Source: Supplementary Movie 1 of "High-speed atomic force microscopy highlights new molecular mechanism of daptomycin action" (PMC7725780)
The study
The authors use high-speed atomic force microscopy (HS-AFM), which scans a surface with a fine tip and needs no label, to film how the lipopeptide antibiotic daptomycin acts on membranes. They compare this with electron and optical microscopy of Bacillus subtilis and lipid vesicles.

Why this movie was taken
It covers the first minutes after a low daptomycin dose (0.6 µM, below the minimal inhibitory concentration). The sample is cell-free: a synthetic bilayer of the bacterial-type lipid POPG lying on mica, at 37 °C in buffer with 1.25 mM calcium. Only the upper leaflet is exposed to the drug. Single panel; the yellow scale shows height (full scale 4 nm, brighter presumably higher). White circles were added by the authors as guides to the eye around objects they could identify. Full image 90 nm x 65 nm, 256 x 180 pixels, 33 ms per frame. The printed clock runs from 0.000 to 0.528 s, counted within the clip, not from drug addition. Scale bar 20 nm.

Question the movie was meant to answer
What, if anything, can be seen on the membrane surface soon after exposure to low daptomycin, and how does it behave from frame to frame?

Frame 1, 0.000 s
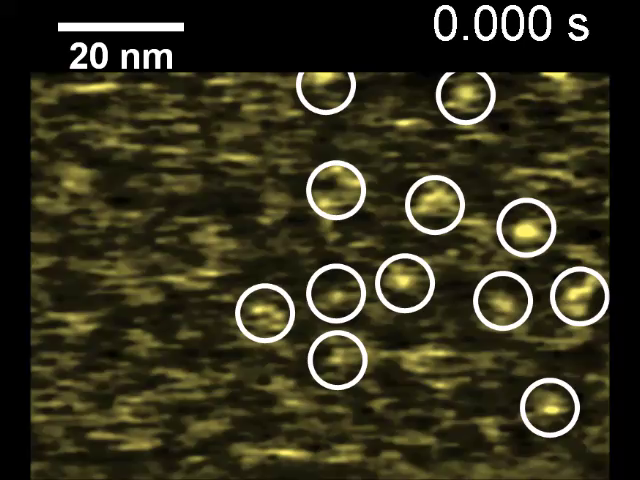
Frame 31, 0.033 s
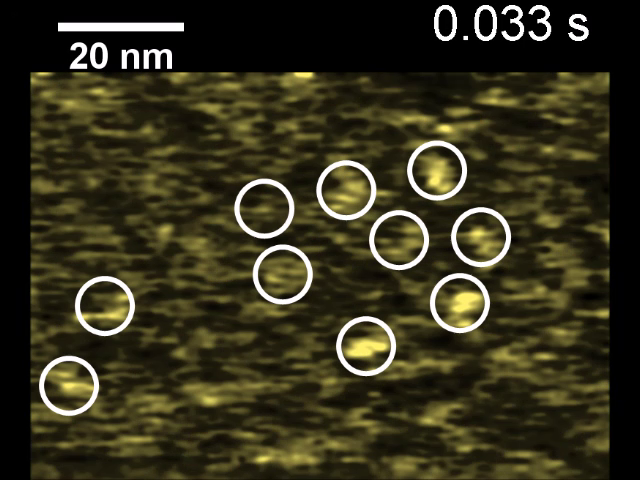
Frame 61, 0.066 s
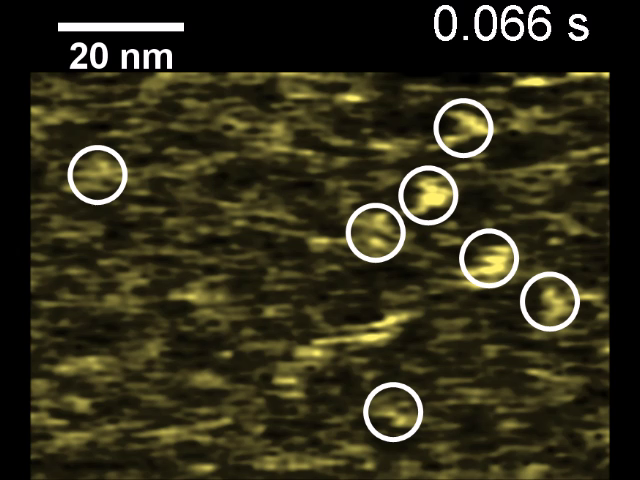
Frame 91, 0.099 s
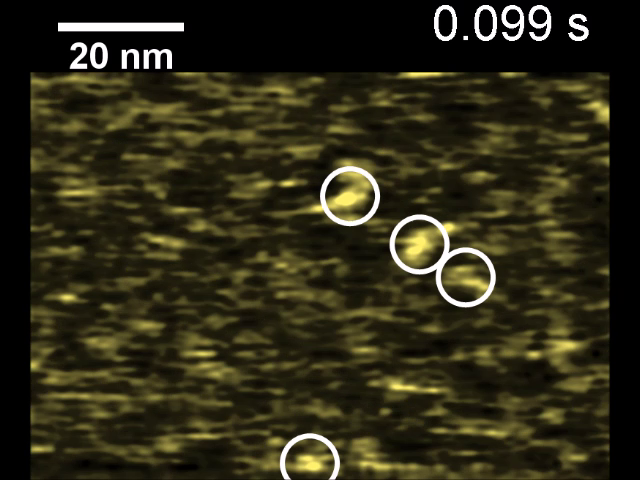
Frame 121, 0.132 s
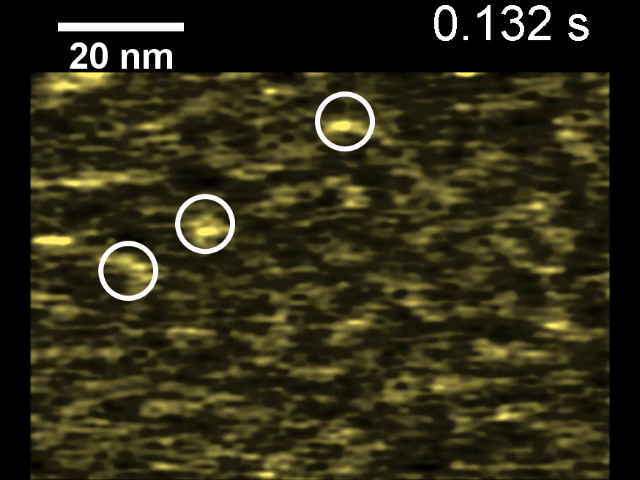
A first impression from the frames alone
Small, discrete raised assemblies (probably daptomycin oligomers) that rarely hold position for 33 ms and never build a lasting cluster or pore. Frames: compact bumps, mostly about 4-6 nm wide, stand above the texture in every scan. Almost all are in new places one scan later, yet some are present each time. No growing aggregate or lasting hole appears. Knowledge: a free lipid or monomer would move too fast to be drawn as a compact bump over several scan lines. Inference: the bumps are multi-molecule, slow or short-lived drug assemblies, an early mobile state before any damage. Their chemistry is unproven because the clip has no drug-free or calcium-free control.

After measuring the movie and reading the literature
Daptomycin bumps real, reported, but slower than stated
Soon after a low dose of daptomycin, small raised bumps appear in new places in every scan of a bacterial-type membrane without building a visible cluster within half a second, as the authors already reported, but bumps drawn this compactly should be at least thirty times slower than the paper states.

First, what could not be tested: no drug-free or calcium-free movie is supplied, so nothing here shows that the bumps contain daptomycin. The one other movie opened, from a later stage, showed none (0 of 1), though contrast and scale differ.

Daptomycin is an antibiotic that inserts into bacterial membranes rich in phosphatidylglycerol. The first reader saw small raised bumps that rarely stayed put and built nothing lasting, and took them for drug assemblies. The paper reports the same from this movie and Fig. 3: oligomers of one to six molecules, temporary ensembles, no permanent clusters.

In the pixels, the brightest bumps exceed matched noise in 14 of 17 scans. Among strong peaks found without using the authors' circles, 30 of 32 span at least eight scan lines, against 7.6 per matched noise set. The faint circles are weaker: only 38 of 82 coincide with a strong peak, and noise peaks can look compact too. One scan later, 33 ms on, 0 of 78 circled bumps have a successor within 2.5 nm. Whether successors lie closer than chance is unsettled: some tests pass at p = 0.01-0.04, others fail. Diffusion and repeated binding and release therefore both remain open, and daptomycin's first membrane contact is known to be reversible within milliseconds. Blind counts stay at 3-6 per scan, so early crowding of circles reflects marking. No growing cluster or pore appears in half a second. One spot in Fig. 3a seems to stay still throughout.

The useful remainder concerns speed. The paper states 300 um/s and a few um2/s. In simulated scans, particles at 0.1, 1 or 3 um2/s gave no compact bump in 240 particle-images each, across changes of size, density and tip response; at 0.001 um2/s 125 of 240 appeared. The visible bumps, if freely diffusing, are thus at least thirty times slower than stated; the closest match is about a thousand times slower. The text also conflicts with itself: dimples at 0.7 um/s are called six times slower than the oligomers. The principle is known: annexin at about 0.8 um2/s appears only as streaks, and trackable nanotube porins are mostly below 0.001 um2/s. Trapping, tip drag and feedback lag were not simulated.

So the observation is confirmed and already published; its chemistry is inferred. Scans before drug, without calcium, and along a single line would decide identity and mobility.

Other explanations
1. Selected noise grains. For: surrogates give 33.6 interior peaks at z>5 against 61 real, and 12.8 against 32 at z>6; about half of noise peaks also span 8 lines; 3 of 17 scans do not beat all surrogates. Against: 30 against 7.6 tall strong peaks. About 15% for the clear set as a whole; likely for many faint circles.
2. Real bumps that appear and vanish (binding and unbinding or vertical fluctuation) instead of diffusing. For: 0 of 78 persist in place; mixed proximity tests; reversible millisecond binding in bulk. Against: Fig. 3c shows a pair followed for about 3 s. About 35%; compatible with drug assemblies.
3. Tip disturbance, debris or feedback artefact. For: slanted streaks at 0.066, 0.297 and 0.363 s and right-hand bias. Against: roughly round shape over many lines. About 10%.
4. Drug-independent bumps of POPG with calcium. Untested; about 15%. Methods say only that drug-free bilayer was checked for homogeneity.
5. Freely diffusing monomers or lipids at a few um2/s. No compact bump in 240 simulated particle-images; below 5%.
The probabilities overlap.

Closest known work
PMC7725780 (opened), the source: same observation and same oligomer reading. Left as new: only the mismatch between its stated mobility and the compact bumps in its own movie.
PMC6255864 (opened): annexin-V at about 0.6-0.8 um2/s appears as streaks because it is too fast for 2D HS-AFM. Same imaging limit, different molecule; so the principle is known.
PMC7368039 (opened): nanotube porins tracked by HS-AFM on mica-supported bilayers, mostly below 0.001 um2/s. Similar mobility, different object.
PMC12129450 (passages opened): daptomycin binds reversibly in milliseconds and inserts over minutes with PG; bulk fluorescence, no single assemblies.
Eight title-and-abstract searches found no other images of single daptomycin assemblies; the last, aimed at a correction of the speed, found none. The publisher's note seen concerns omitted movies only.

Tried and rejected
A check: scale-bar code failed; redone in a check (125 px = 20 nm). A check returned nothing; redone as checks. Inverted-contrast count rejected as a control: display is clipped. A falling bump population rejected: blind counts are steady. Linking tracks rejected: proximity tests weak and mixed. Earlier wording 'a thousand times slower' narrowed to 'at least 30-fold' after varying size, density and tip response. Compactness alone as proof against noise rejected: 47-59% of noise peaks also span 8 lines. Height in nm not estimated (no colour bar). Pair attraction not retested (too few secure bumps).

